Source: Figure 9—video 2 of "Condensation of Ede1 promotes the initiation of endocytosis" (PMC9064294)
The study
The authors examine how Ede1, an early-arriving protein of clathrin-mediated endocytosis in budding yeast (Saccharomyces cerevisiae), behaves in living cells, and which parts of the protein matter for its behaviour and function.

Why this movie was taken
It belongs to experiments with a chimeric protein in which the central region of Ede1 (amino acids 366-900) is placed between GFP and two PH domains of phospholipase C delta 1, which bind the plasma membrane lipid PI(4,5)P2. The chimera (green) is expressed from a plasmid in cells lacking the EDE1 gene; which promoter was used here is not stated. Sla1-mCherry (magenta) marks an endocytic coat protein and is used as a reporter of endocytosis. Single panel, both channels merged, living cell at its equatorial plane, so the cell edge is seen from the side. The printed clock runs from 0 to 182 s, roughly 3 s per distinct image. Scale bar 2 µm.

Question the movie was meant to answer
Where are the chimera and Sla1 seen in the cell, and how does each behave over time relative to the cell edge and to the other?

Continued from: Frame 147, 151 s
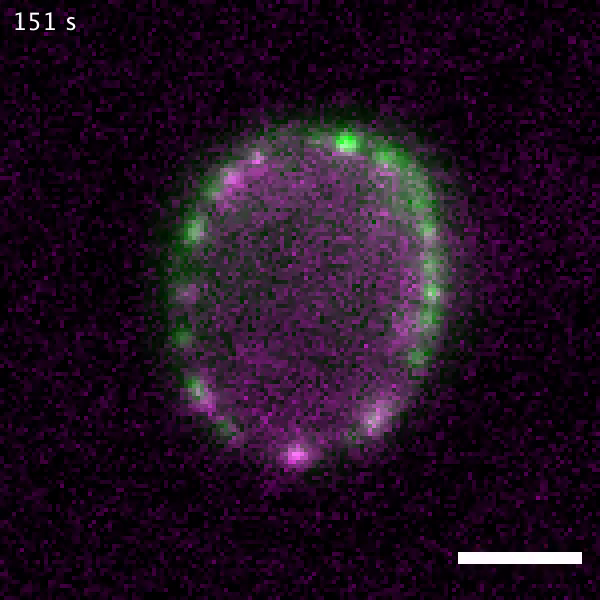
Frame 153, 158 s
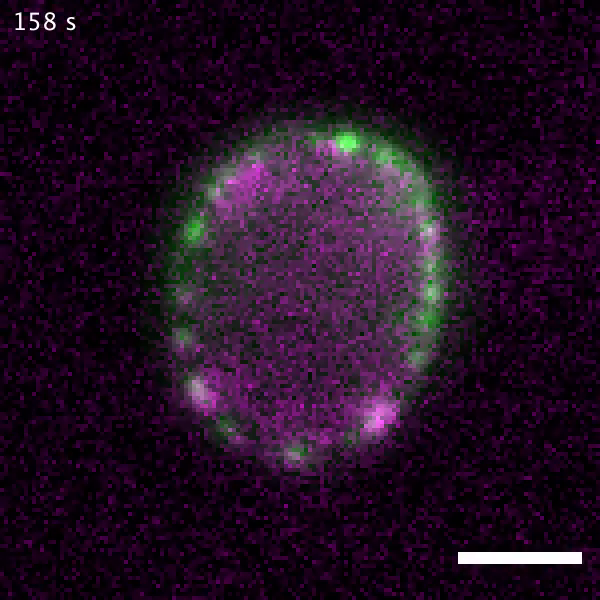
The cell now releases the coats that had just built up at its lower end and upper left, while the chimera clusters beneath them hold position. At the lower end, strong Sla1 at 151 s is weaker at 155 s and mostly gone by 158 s, leaving a modest chimera punctum. No inward step is resolved, and Sla1 had appeared only by 145 s, so part of this site's cycle probably lay out of focus or fell between frames. Nearer the upper end on the left, the two patches merge into a haze that spreads inward, fitting probably actin-driven internalization and uncoating.

The lower-right cluster keeps building and now carries the brightest coat, still at the cortex over its chimera. Sla1 also strengthens at the upper lower-left cluster, on an upper right-flank cluster and beside the upper-end punctum.

The upper-left flank cluster is bare of Sla1 by 155-158 s, so its brief rise at 148 s did not lead to a sustained coat; weak or abortive recruitment is plausible.

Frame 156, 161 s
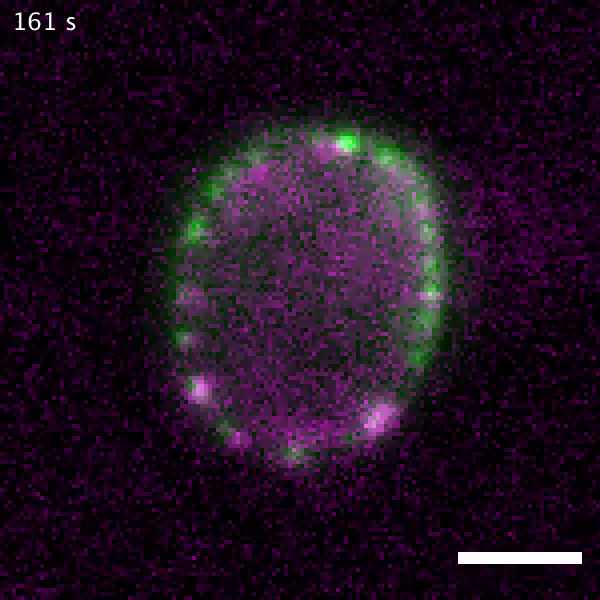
The upper-left coats finish leaving while the lower half of the cell keeps assembling new ones. Near the upper end on the left, the inward Sla1 haze shrinks within one interval to a faint remnant, and the chimera clusters at the cortex outside it remain. This supports the earlier reading of internalization followed by uncoating.

At the upper lower-left cluster, Sla1 becomes brighter and more compact and now largely overlaps the chimera, so this coat is probably maturing. The lower-right coat stays bright at the cortex with no inward step. Sla1 also appears beside the lower of the two lower-left clusters, offset along the cortex, so it may mark an adjacent site rather than reuse of that cluster.

On the right flank, the upper cluster loses some of its recent Sla1 without a resolved inward movement. One interval cannot separate departure from fluctuation there.

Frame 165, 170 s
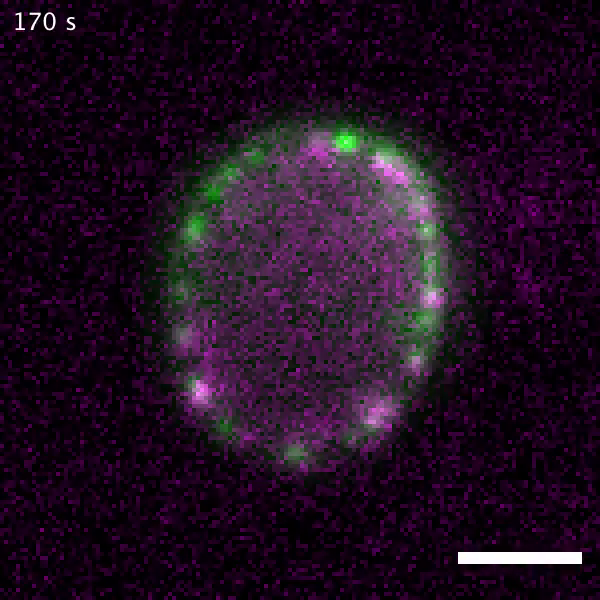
The membrane shifts assembly toward the right flank and shoulder while the largest coat begins to leave. The lower-right coat stays bright through 164 s, weakens slightly at 167 s and is a looser, dimmer patch by 170 s, now lying inward of its chimera for the first time. This fits early internalization and uncoating, but departure is incomplete.

On the right flank, the middle cluster accumulates Sla1 steadily, and the lowest gains some by 170 s, about 20 s after losing its previous coat. The upper-right shoulder builds Sla1 over roughly 12 s, with the largest step between 167 and 170 s, when an elongated patch stands out inward of its chimera. Sla1 rises together along about a micrometre of this membrane, which suggests several neighbouring sites assembling there, too close to separate.

The upper lower-left coat stays bright, while the patch offset from its neighbour fades and that neighbour's chimera remains. Sla1 beside the upper-end punctum sharpens at 167 s, then spreads inward, leaving the punctum unchanged.

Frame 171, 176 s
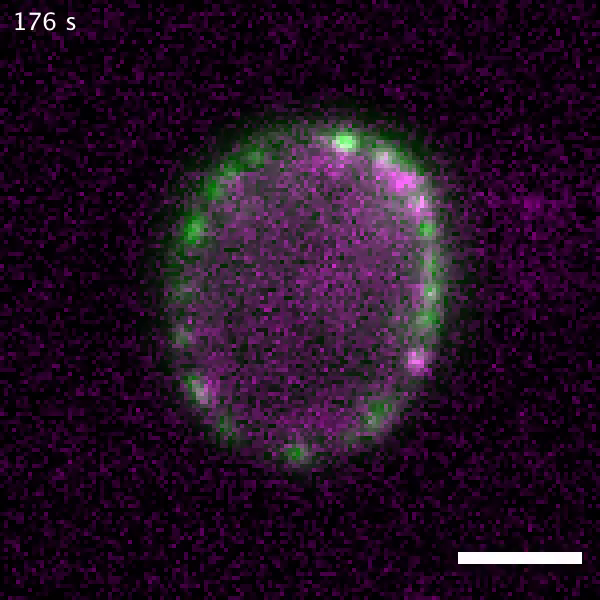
The largest lower coats finish or begin finishing their cycles while their chimera clusters stay at the cortex. The lower-right coat, already loosening at 170 s, is a faint inward remnant at 173 s and gone by 176 s, which confirms that it was departing and leaves the chimera punctum exposed. This fits probably actin-driven internalization and uncoating. The upper lower-left coat stays compact and strong at 173 s, then loses about half of its Sla1 within one interval, the remainder lying slightly inward. The middle right-flank cluster also sheds Sla1, but with no resolved inward step.

Assembly continues at the lowest right-flank cluster, where Sla1 clearly strengthens. On the upper-right shoulder, the elongated Sla1 patch resolves into separate spots, one bright and well inward of the chimera, supporting neighbouring sites at different stages. Sla1 beside the upper-end punctum disperses inward as the punctum itself gains some, possibly starting another coat.

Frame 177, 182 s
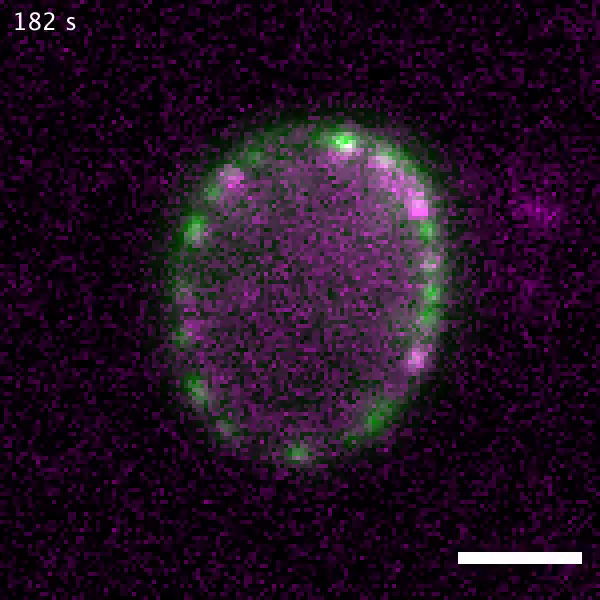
The cell ends the movie still cycling coats over chimera clusters that have kept their places. On the upper-right shoulder, the bright inward Sla1 spot weakens at 179 s and is a looser haze by 182 s, while its neighbour along the cortex strengthens. This supports separate sites at different stages, the first probably internalizing and uncoating. The upper lower-left cluster loses most of its remaining Sla1 and keeps its chimera.

New assembly is clearest on the upper left, where Sla1 rises steadily just inward of the chimera-lined membrane. The upper-end punctum holds Sla1 on its inner side, probably beginning a sixth coat. The lowest right-flank coat persists, with little change.

Over three minutes, the Ede1 core plus PI(4,5)P2 tethering forms long-lived membrane clusters, while Sla1 assembles and leaves within tens of seconds. Long life alone is not unusual: some native Ede1 patches in mother cells also last through 3-minute movies, whereas in daughter cells Ede1 disappears as the actin-stage protein Myo5 arrives (PMC11451990). What stands out here is that the clusters stay as coats leave. They probably serve as reusable platforms that escape that release, although unresolved neighbouring sites could inflate the count of reuse.

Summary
In this ede1Δ cell, the Ede1 central region, tethered to PI(4,5)P2, forms discrete clusters along the plasma membrane, while Sla1 coats assemble and leave around them. At 0 s the chimera already occupies many cortical puncta over a fainter rim, and they keep their places through 182 s, with displayed brightness changing by no more than about 16%. Sla1 patches last around 20 s above background. Many shift slightly inward and disperse within about 3-9 s, as expected if actin pulls the coated membrane in before uncoating; neither actin nor vesicles are labelled here. Chimera signal changes by only about 3% on average as nearby Sla1 leaves. The upper-end cluster sheds Sla1 at about 12-15, 40, 71-80 and 102 s, each time with an inward step of roughly 0.12-0.17 µm. A probable fifth coat fades from 127 s without such a step, and Sla1 is back by 182 s. Other clusters cycle out of phase. Some coats mature where chimera is sparse, as on the flank at 0-15 s. Self-association plus lipid tethering probably lets clusters outlast individual coats.

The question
The movie answers this clearly for location and relative behaviour. The chimera lies in stable cortical puncta, recognizable at matching places at 0, 71, 114, 151 and 182 s. Sla1 forms transient patches overlapping, just inward of or beside them, and its patches lie closer to chimera peaks than random placement along the cortex would give. Inward displacement is visible at 71 s on the upper left, and by 80 s that coat has gone while its chimera remains. The movie only partly answers whether one cluster serves successive coats. Upper-end coats coincide within about 0.1 µm, but on the lower left they form either on a cluster or about 0.3 µm beside it, and the separate patch beside the upper-end punctum at 114 s shows how neighbours could inflate the count. The companion 5-minute TIRF movie supports local recurrence: Sla1 peaks repeatedly at persistent chimera puncta. This movie cannot show that Sla1 loss equals vesicle formation, or, without a control, how much the chimera restores endocytosis.

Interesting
First, the upper-end cluster loses coats roughly every 25-35 s, then takes longer to begin its probable sixth. A persistent cluster may reload once a coat leaves. I am fairly confident of local recurrence, less of regular timing. Super-resolution tracking and interval statistics across cells would test both.

Second, coat size does not follow chimera amount: across about 40 Sla1 patches, peak brightness shows no clear correlation with local chimera, and the brightest patch at 127 s and the lower-end coat at 151 s accompany little or modest chimera. Other early proteins may set coat size. I am fairly confident of the mismatch, though focus affects brightness. Repeating this per site with and without other early proteins such as Syp1 would test it.

Third, some Sla1 leaves without a resolved inward step (right flank, about 127 s), and weak upper-left flank signal flickers at 139-155 s. These could be abortive coats, or sampling, noise and focus effects; my confidence is low. Faster imaging with Abp1 and Sla1 would distinguish them.

